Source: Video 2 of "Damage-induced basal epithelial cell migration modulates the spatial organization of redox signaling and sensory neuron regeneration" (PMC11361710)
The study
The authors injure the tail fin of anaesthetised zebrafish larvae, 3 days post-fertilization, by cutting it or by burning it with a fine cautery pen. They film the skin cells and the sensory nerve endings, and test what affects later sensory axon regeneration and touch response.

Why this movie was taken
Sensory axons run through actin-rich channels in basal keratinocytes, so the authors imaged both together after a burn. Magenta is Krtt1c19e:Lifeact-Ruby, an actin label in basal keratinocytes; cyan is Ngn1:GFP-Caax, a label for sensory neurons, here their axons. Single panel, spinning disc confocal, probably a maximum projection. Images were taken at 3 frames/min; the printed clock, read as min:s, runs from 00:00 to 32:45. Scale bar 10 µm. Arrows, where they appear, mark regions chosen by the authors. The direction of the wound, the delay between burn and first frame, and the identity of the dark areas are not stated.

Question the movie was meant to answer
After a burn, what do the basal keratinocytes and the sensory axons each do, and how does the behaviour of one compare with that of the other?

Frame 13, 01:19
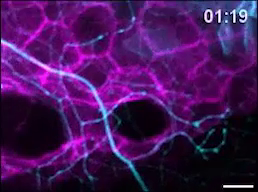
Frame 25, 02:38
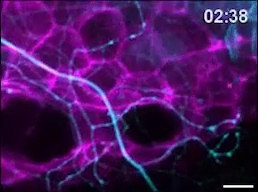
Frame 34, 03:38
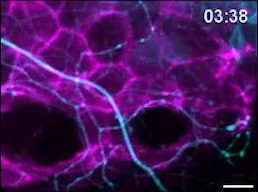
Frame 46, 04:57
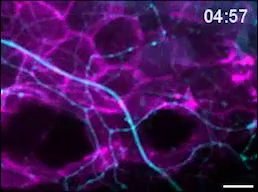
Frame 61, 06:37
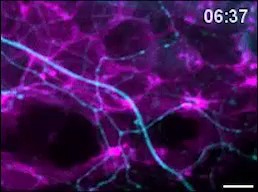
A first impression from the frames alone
A nearly stationary second layer, marked by the branch end and perhaps a faint GFP body, gives an internal reference for skin sliding. Seen: the angled branch lies ahead of the thick axon at first, is overtaken, and is then drawn out behind it. Its far end barely moves for about 20 minutes while nearby skin travels many µm. The far part has little Lifeact around it, unlike axons in labelled skin. From about 18:11 a faint, blurred GFP body lies along this branch; from about 21:50 to 29:26 it keeps roughly the same distance from the far end while deeper skin passes. Inference: both may belong to another layer or depth, so much of the motion would be epidermis sliding over a quieter substrate, not stage drift. The 30:26-32:45 reversal, which also moves the branch end, would then include whole-fin motion. Whether the drawn-out branch is a pre-existing axon being uncovered, newly stretched membrane, or an axon slipping from its channel is unknown.

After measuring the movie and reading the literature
Nerve branch end stays put while skin slides
In one film of burned zebrafish tail skin, the skin and most nerve fibres slide tens of micrometres across the picture, but the far end of one fine nerve branch and one large faint patch stay almost in place after the first eight minutes, and the branch is drawn out behind the moving skin.

The decisive test, depth from a z-stack, could not be run, and nothing here repeats the finding: it rests on one branch in one fish.

Sensory axons run ensheathed in basal keratinocytes, and the source paper shows them moving with those cells after a burn. The first reader proposed two exceptions, a branch end and a small GFP body. One of the two holds.

Between 07:56 and 30:06 the branch end moves about 13 px (4 µm), while skin and axon features move 86-123 px (29-41 µm). In the clearest window, 14:33-22:10, it moves 0.2 px against 43-70 px (automatic tracking agrees where run). A gap in the Lifeact label slides past it. The branch lengthens from 2.7 to 27 µm in projection.

The small GFP body fails: it passes the branch end and moves 44 px while paired axons move 43 px. It only seemed fixed once the skin had slowed.

A large diffuse GFP body is a better second reference: 27 px at 07:56, then 28-36 px until about 22:30. In all, 2 features are quiet and 9 of 9 others move.

Several measurements weaken the picture. In the first four minutes the branch end moves 21 px against 28-30 px for skin, so the motion is mostly shared. The two quiet features disagree by up to 12 px (4 µm). Skin speed is uneven, faint Lifeact features in the dark area move at an intermediate rate, and in the reversal the branch end moves more than the skin (8 against 3.5-5 px). The branch is hidden at 04:38-06:17, with an 8-px jump in y.

Seen, then: different speeds at neighbouring places, which uniform drift cannot give. Inferred: the branch end is held below the basal sheet, perhaps where the axon crosses the basement membrane (0.55). A superficial position, slippage, or uncovering of a deeper axon remain possible, and dimming does not separate them.

Of three other movies none can test the branch; Video 3 agrees loosely with quiet deeper tissue.

The paper reports unmoved cell bodies and axons moving with keratinocytes; Figure 3D contains the branch unmarked. Skin moving over stationary tissue, used as a reference, is known after other tail wounds (PMC7721437), and axons lengthening from an anchored end are known in the olfactory placode (PMC5561127). What I did not find in print is this local exception, in a single case.

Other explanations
(1) Uniform drift or whole-fin motion only. Against: 0.2 px beside 43-70 px. Explains most of the first 4 min and part of the reversal. 0.03.

(2) Branch end in the superficial layer, above the basal sheet. For: a projection cannot give depth. Against: the paper infers that superficial cells are pulled along; Krt4-labelled skin moves far after burn in Video 1. 0.15.

(3) Axon slips out of its keratinocyte channel, or skin speed is uneven in one layer, so the end is still by chance. For: the left varicosity is slow early; dimming. Against: near-zero end motion for over 15 min while features on both sides pass. 0.17.

(4) A pre-existing deeper axon is uncovered. For: the end grows clearer as the gap edge passes. Against: a short hook is followed continuously as it lengthens with the moving attachment. A variant of the best reading that would remove the stretching. 0.2 as a contributor.

(5) Identity swap during the hidden interval. For: 8-px y jump. Would leave the 06:37-30:06 result. 0.2.

(6) Small GFP body marks the quiet layer. Rejected.

Ratings for 4 and 5 overlap with the others.

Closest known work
Nearest: PMC7721437 (Kennard & Theriot 2020; opened, passages). After larval tail wounds 'only the skin cells migrated'; non-skin signal was treated as stationary and used to remove drift. Same: skin moving over quiet tissue used as internal reference. Left as new: one axon branch with a still end, lengthening as burned skin moves off.

PMC11341088 (eLife Insight; opened, passages): basal cells migrate between stationary superficial and mesenchymal cells (citing Gault 2014); after burn they drag superficial cells and displace axons from their cell bodies. Differs: no local anchor in the passages read.

PMC5561127 (Breau 2017; opened, passages): olfactory axons lengthen as cell bodies move passively from anchored tips. Same: anchored end, passive lengthening. Differs: development, no skin or wound.

PMC6602581 (Miskolci 2019; opened, passages): burn disrupts fin collagen; no layer motion in the passages read.

PMC11361710: source paper, read in part. PMC6450671 and PMC12114523: abstract openings only, not opened.

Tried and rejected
Small GFP body as a fixed marker: it moves with the paired axons. Centroid tracking of the large body: captured by the thick axon late. Rolling template of the same body: 24 px at u44 against 36 px by fixed template; unresolved, though both are far below skin motion. Video 3 threshold tracking jumped to other objects; replaced by NCC. Faint Lifeact features in the dark area move at an intermediate rate; layer unknown, and they count against a clean two-speed picture. Dimming as a test of stretch (median 103 to 21): not decisive, because display values are compressed and I made no bleaching control on a neighbouring branch. Skin tracks are block-matching tracks (step NCC at least 0.6), not each checked by eye.

